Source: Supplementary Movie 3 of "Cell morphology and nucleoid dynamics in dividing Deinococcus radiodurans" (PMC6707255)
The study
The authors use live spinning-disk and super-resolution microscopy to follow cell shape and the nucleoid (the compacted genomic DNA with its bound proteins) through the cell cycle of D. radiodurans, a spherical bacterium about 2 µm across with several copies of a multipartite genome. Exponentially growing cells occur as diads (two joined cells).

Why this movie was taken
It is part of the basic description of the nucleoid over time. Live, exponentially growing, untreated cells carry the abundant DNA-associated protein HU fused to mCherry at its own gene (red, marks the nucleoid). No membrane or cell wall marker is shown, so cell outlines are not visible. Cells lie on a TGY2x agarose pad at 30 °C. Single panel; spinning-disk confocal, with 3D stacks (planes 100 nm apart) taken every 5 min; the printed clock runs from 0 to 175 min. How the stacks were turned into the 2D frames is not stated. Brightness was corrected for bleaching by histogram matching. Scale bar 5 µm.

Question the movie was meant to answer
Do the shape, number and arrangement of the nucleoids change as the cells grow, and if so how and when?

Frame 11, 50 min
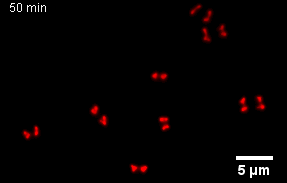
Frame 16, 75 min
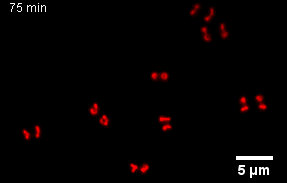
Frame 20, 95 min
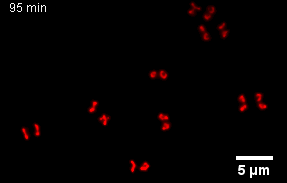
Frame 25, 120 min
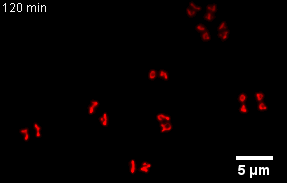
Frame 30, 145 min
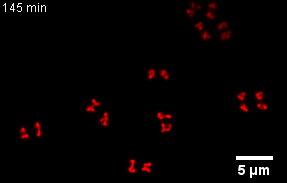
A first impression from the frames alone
A four-cornered ring holds for about 20 min, then becomes a four-armed cross within one 5 min interval. Frames: an angular ring with a dim core is present from about 70 to 90 min. At 95 min it is a cross with a filled centre, and its arms point roughly where the ring's corners were. The cross then holds for about 20 min before one side arm is lost. Inference: the nucleoid may dwell in semi-stable folds and switch quickly, with four DNA-rich corners kept while the links between them move from the rim to the centre. Four corners could correspond to genome copies or replicated arms, but no locus is labelled. Tilting of a 3D body is the main alternative.

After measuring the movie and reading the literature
A four-cornered DNA ring closes into a cross
In one dividing Deinococcus cell, the packed DNA keeps a four-cornered ring shape for about 20 minutes, then narrows over about 10-15 minutes into a cross and next a side-lobed bar; the authors already describe the square and its opening towards rods and branched shapes, and nothing measured here shows a two-state switch.

One nucleoid of 16 measured makes a clear ring-to-cross change; a second, botR, shows a weaker and slower version. The tests that would settle the cause, z-stacks, faster imaging, a membrane marker and locus labels, cannot be run here.

What is seen: the lower nucleoid of the left-of-centre diad is a ring with four bright corners from 70 to about 85-90 min. Its centre is about half as bright as its rim, then equal to it at 100 min. A four-arm detector fires at all five frames from 95 to 115 min, the strongest run in the movie. Signal is steady, and there is no sharpness step or unusual shared change, so a focus or display step is unlikely.

The timing needs correction. The ring wall is already open at 90 min, with hole depth down from 13% to 4% of peak. At 95 min the right arm is faint; the neat cross comes at 100 min. Later the right arm goes and a slit reopens beside the bar, at the old hole's position, and the 125 min shape correlates 0.85-0.90 with the ring. I read this as a ring opening and narrowing, with its hole dropping below resolution. That mechanism is inferred.

Semi-stable folds with fast switching are not supported. Both shapes do plateau, but the contrast between before and after 95 min is only the 77th percentile of 297 values from 11 other nucleoids, and the 90-95 min step is smaller than this nucleoid's own 65-70 min step. Movie 2, without the HU fusion, has weak four-armed shapes in 6 of 227 nucleoid-frames, but its rings are not resolved, so the sequence is untestable there. In Movie 5 one toroid loses and regains its hole within minutes.

Tilt remains open. Toy bent rings fill their centres at 45-60 degrees with width changes like those seen, though a flat ring gives a bar. The authors say nucleoids rotate, an older study saw ring-to-crescent sections and inferred tilt, and the projection is unstated.

The paper already reports toroids becoming squares with bright vertices, then opening, elongating and branching. Supplementary Fig. 8f, made from this movie, contains a square that looks like this nucleoid at about 85 min (visual match). What is left is one cross lasting about 20 min where the paper's route names a crescent. Corners as genome copies are untested; single E. coli chromosomes also often show four blobs.

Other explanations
1. Tilt or rotation of a 3D body, about 20%, possibly together with the best explanation. For: length is kept while only width narrows; toy bent rings fill their centre at 45-60 degrees (0.57-0.94) with width 0.29->0.24-0.25 um, near the observed 0.30->0.24; authors say nucleoids rotate and reorganise in seconds. Against: a flat ring so tilted becomes a bar (0.12-0.18 um), not a cross; the toy was not fitted or shown to give four arms. Not excluded: stacks unavailable, projection unstated.
2. Semi-stable fold with quick switch, about 10%. For: plateaus at 70-85 min (NCC 0.92-0.97) and 100-115 min (0.93-0.97); the cross detector's strongest run is here. Against: change spread over about three frames, partial return to ring-like shape, contrast only 77th percentile, one clear event.
3. Focus, bleaching correction, saturation or compression, about 5%. For: histogram matching, saturation, tiny hole. Against: no sharpness step or shared change at 90-95 min.
4. Corners as genome copies or arms: untested. Fig. 6 gives about 2-4.5 oriC foci, radially spread, and about one central ter focus per cell; no corner-by-corner match. E. coli rings of a single chromosome most often show four blobs, so four need not mean four copies.

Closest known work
Nearest: PMC6707255 (opened; source). Same: square with bright vertices in this movie, opening towards elongated and branched forms, fast reorganisation. Left as new: one cell in which a named-type square is followed by a symmetrical cross lasting ~20 min, without a clear crescent.
PMC6522522 (opened in passages): circular E. coli chromosome in widened cells, a ring of 3-8 blobs, four most common, rearranging at minute scale. Differs: species, drug-widened cells, single chromosome; no cross in passages read.
PMC1079854 (opened in passages): DAPI rings in Deinococcus; serial optical sections go from ring to crescent, explained by a tilted body. Differs: no time-lapse. Supports the tilt rival.
PMC11758949 (opened in passages): contact maps of D. radiodurans; no nucleoid shape imaging found by the words searched.

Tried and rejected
Against my reading: (a) the cross is not a fleeting frame: the detector fires five frames in a row and with the movie's highest scores, so this nucleoid's cross is unusual in clarity. (b) Both plateaus are self-similar. (c) No crescent stage is seen, unlike the paper's route. (d) The 90->95 step is larger than most (88th percentile).
Against the switch: contrast 77th percentile; the focal cell has a larger split, 0.153, at 150 min.
Corrected from my first version: I said no other nucleoid did this. BotR had holes at 70 and 85 min (depth 0.25, 0.13) and weak four-arm hits at 85-90, 115-120 and 130 min (0.13-0.27), overlapping in time with its ring, so it is a weaker and slower case, not a clean repeat. In all, 19 of 747 Movie 3 nucleoid-frames score as four-armed, 5 of them this nucleoid at 95-115 min; the threshold was set by me and touching neighbours may add hits.
"Every other nucleoid reaches more" compares a maximum over 27 times with one chosen time; the pooled percentile is the fairer number.
Rejected: focus/display step. Not rejected: tilt (illustrative toy). Limits: first watershed tracks split some nucleoids and inflated large steps; neighbours intrude in c1, c2, r1, r2; the hole measure finds visible rings (botR 14%, midL 10%) but misses faint round ones (midR 75-95 min). Movie 5 yielded 19 distinct frames, fewer than ~30 expected, so its time labels are approximate.

